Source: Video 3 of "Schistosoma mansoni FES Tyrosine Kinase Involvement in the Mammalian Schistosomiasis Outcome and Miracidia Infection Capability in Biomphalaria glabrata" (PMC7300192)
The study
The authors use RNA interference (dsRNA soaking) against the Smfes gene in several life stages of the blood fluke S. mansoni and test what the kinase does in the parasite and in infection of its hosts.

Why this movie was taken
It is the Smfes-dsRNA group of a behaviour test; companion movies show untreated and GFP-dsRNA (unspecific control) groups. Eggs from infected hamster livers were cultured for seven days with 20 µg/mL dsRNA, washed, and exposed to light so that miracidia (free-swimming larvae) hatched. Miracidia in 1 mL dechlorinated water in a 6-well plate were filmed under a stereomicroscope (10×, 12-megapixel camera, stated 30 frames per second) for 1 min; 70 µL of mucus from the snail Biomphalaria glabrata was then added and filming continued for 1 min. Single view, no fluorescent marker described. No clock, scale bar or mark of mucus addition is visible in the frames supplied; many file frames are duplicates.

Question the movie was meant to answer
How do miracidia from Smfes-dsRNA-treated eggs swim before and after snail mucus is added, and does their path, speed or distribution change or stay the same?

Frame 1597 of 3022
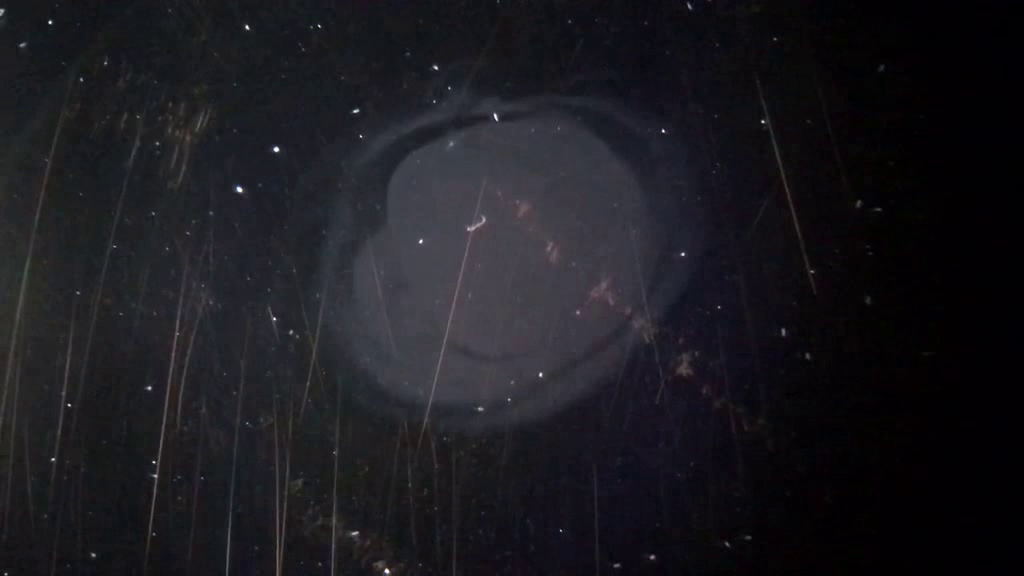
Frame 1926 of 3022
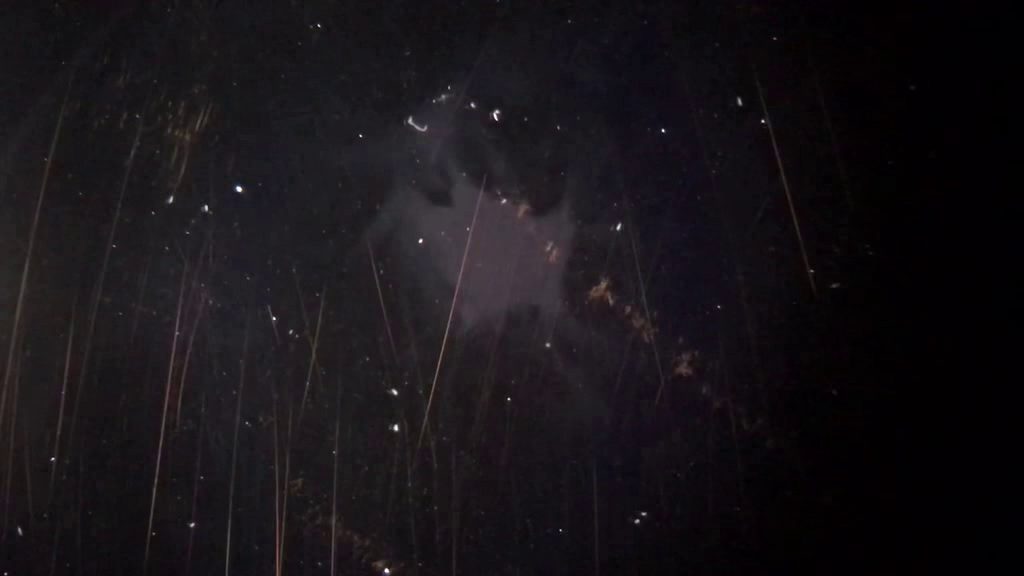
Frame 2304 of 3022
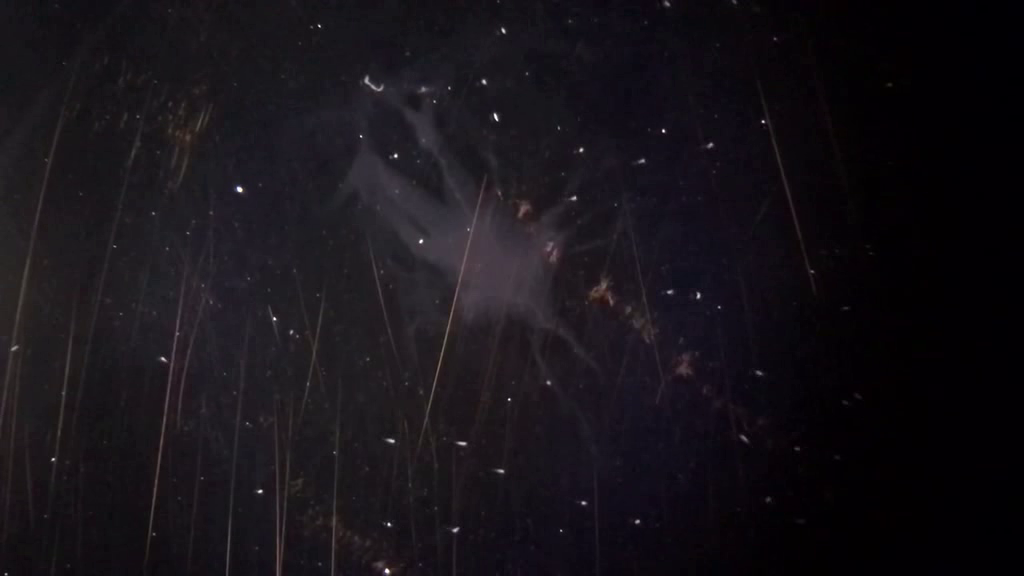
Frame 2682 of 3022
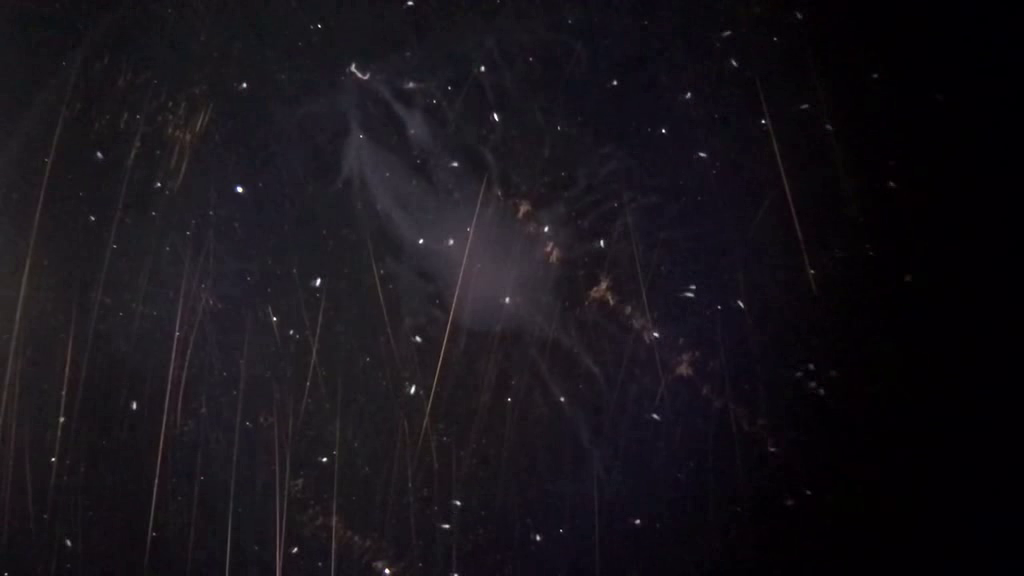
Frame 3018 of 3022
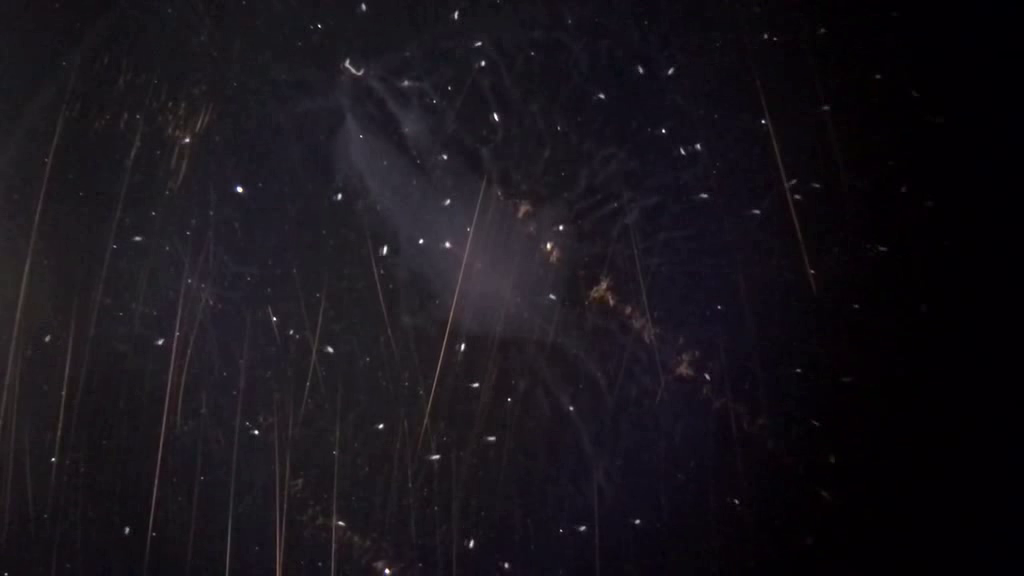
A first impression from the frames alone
A larva in the mucus seems moored: it swings but keeps almost the same position. Seen: at 2673, 2682, 2845, 2931 and 3018 the second body lies at nearly the same small distance and direction from the fixed body; the notes record it arriving as a swimmer and then swinging from side to side. Established: miracidia attach to snails with the apical papilla. Inference: plain slowing in viscous fluid would still let a larva drift or wander, whereas swinging about one point suggests attachment at one end, to a mucus strand or the fixed body. This would be a later step of host contact than turning or slowing, and would bear on SmFES because the kinase is located at the terebratorium.

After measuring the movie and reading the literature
Larva circles on the spot in snail mucus
One blood-fluke larva that swam into snail mucus spent the last part of the film going round in a very small circle; the picture does not fit a larva held by one tip, and turning on the spot in snail mucus had been described before.

Two decisive tests cannot be run on this film: a cue-free gel, and close-up filming at full frame rate. What triggers the behaviour is therefore untested, and all positive claims rest on one larva.

A miracidium that meets its snail host slows, turns on the spot and fixes its front end. The first reader thought one larva in the mucus patch of the presumed SmFES-knockdown movie had reached that last step: moored by one end and swinging.

The larva does stay put. It arrives at about frame 2605 and is still there at 3019, beside a body that is static to 0.05 px. But it circles rather than swings: 53 of 53 usable steps go the same way round, on a circle 2 to 3 px in radius, once every 34-37 file frames at first and about 22 later. Sparse stills of a circle look like swinging.

Is it held by its tip? Then the body should lie along the radius and one end should stand still. In 5 of 5 segments the body lies 32-52 degrees off the radius, and the best point on its axis wanders 1.6-2.1 px, more than any of 2000 noise-matched end-pivot resamples in each segment. The centre also moves 3.8 px while the mucus moves 0.2 px or less. Against this, scatter does fall somewhat toward the inner end, and 12 of 58 axis readings are near radial. A strand attached off the axis is not excluded. The bright body is too far away to be the anchor; a speck inside the early orbit lies outside the late one.

Staying on the spot is not limited to this movie. One larva in the untreated control loops in the mucus region, rests, then keeps changing direction in place, though with no consistent sense. The GFP control has only a brief weak candidate. No multi-turn tight orbit was scored before mucus in any of the three movies.

The source paper reports continuous circular movement at the mucus in controls and no change in most, not all, knockdown larvae; Figure 8A plots localised tracks. Wang et al. 2019 had described miracidia confined to mucus with 'periods of rapid rotation from their anterior point'. The behaviour is known. What is left is a single-larva detail: an orbit without an end pivot, faster after another larva's close pass. It says nothing firm about SmFES.

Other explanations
(1) Mooring by one tip on the body axis: about 7%. For: keeps one place; Wang et al. describe rotation from the anterior point; scatter falls somewhat toward the inner end. Against: axis off radial in 5 of 5 segments and pivot residual above all of 2000 noise-matched resamples in each; centre drifts relative to mucus. Which end is the front is not visible.
(2) Tether off the body axis (sticky strand) or a bent body: about 17%. For: oblique angle, reduced scatter toward the inner end and slow drift could fit; strands exist in the patch. Against: no strand to the larva is visible. Not excluded.
(3) Anchoring to the bright body: about 1%. It is 27 px away, present before mucus, outside the orbit.
(4) Circling a debris speck: about 4%. A faint static speck at (449,240) is inside the early orbit but about 6 px from the late centre, outside its 2.1 px radius.
(5) Passive trapping or simple slowing: about 4%. It keeps taking 3 px steps in one sense, and another larva crosses the same spot and leaves. A viscous effect on turning is not tested.
(6) Tracking, drift or codec artefact: about 2%. Static body scatters by 0.05 px; larva seen by eye in successive frames.

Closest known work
PMC6358113 (Wang et al. 2019; opened; the assay the source paper adapted) is nearest. Same: S. mansoni miracidia given B. glabrata crude mucus localised strictly within it, with repeated extension-contraction and 'periods of rapid rotation from their anterior point'; 30 min after peptide P12, 'small magnitude rotations'. Differs: not knockdown larvae, anterior point stated as pivot. Left as new: only the geometry of one larva's orbit, with no end pivot, and its change of period.
PMC7300192 (source; opened): continuous circular movement at the mucus in controls; no body-scale measurement.
PMC13026224 (opened by keyword): exposure to miracidial neuropeptides increases slow, circular movements; no mucus in the passage read.
PMC12393456 (opened by keyword): no match.
PMC9589101, PMC6744689, PMC7369018, PMC12648805: seen in search results only, not opened.

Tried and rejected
Took the J-shaped bright object at upper left as the 'fixed body' at first; the pair meant is at (421,241) and (448,244). First detection run gave no output, replaced by a check. A loose confined-and-moving filter returned mostly flickering static marks and slow drifters, replaced by a consistent-sense circle fit and rotary spectrum; the spectrum filter also flags slow drifters at 60-73 frame periods in all movies, which are not orbits. Frame-to-frame axis differences were uninformative for the orbiter (62% then 47% negative), as the axis is 180-degree ambiguous at this sampling. Centroid tracking of the J object failed. A static-speck check in Video_1 crashed, so the control larva has no in-movie stability reference. My first synthetic pivot control had no axis noise and was too easy; a check repeats it with the observed noise. My earlier wording that the control larva 'rotates' is withdrawn: its axis changes lack a consistent sense. No group rates were compared: one movie per group, different lighting and magnification.

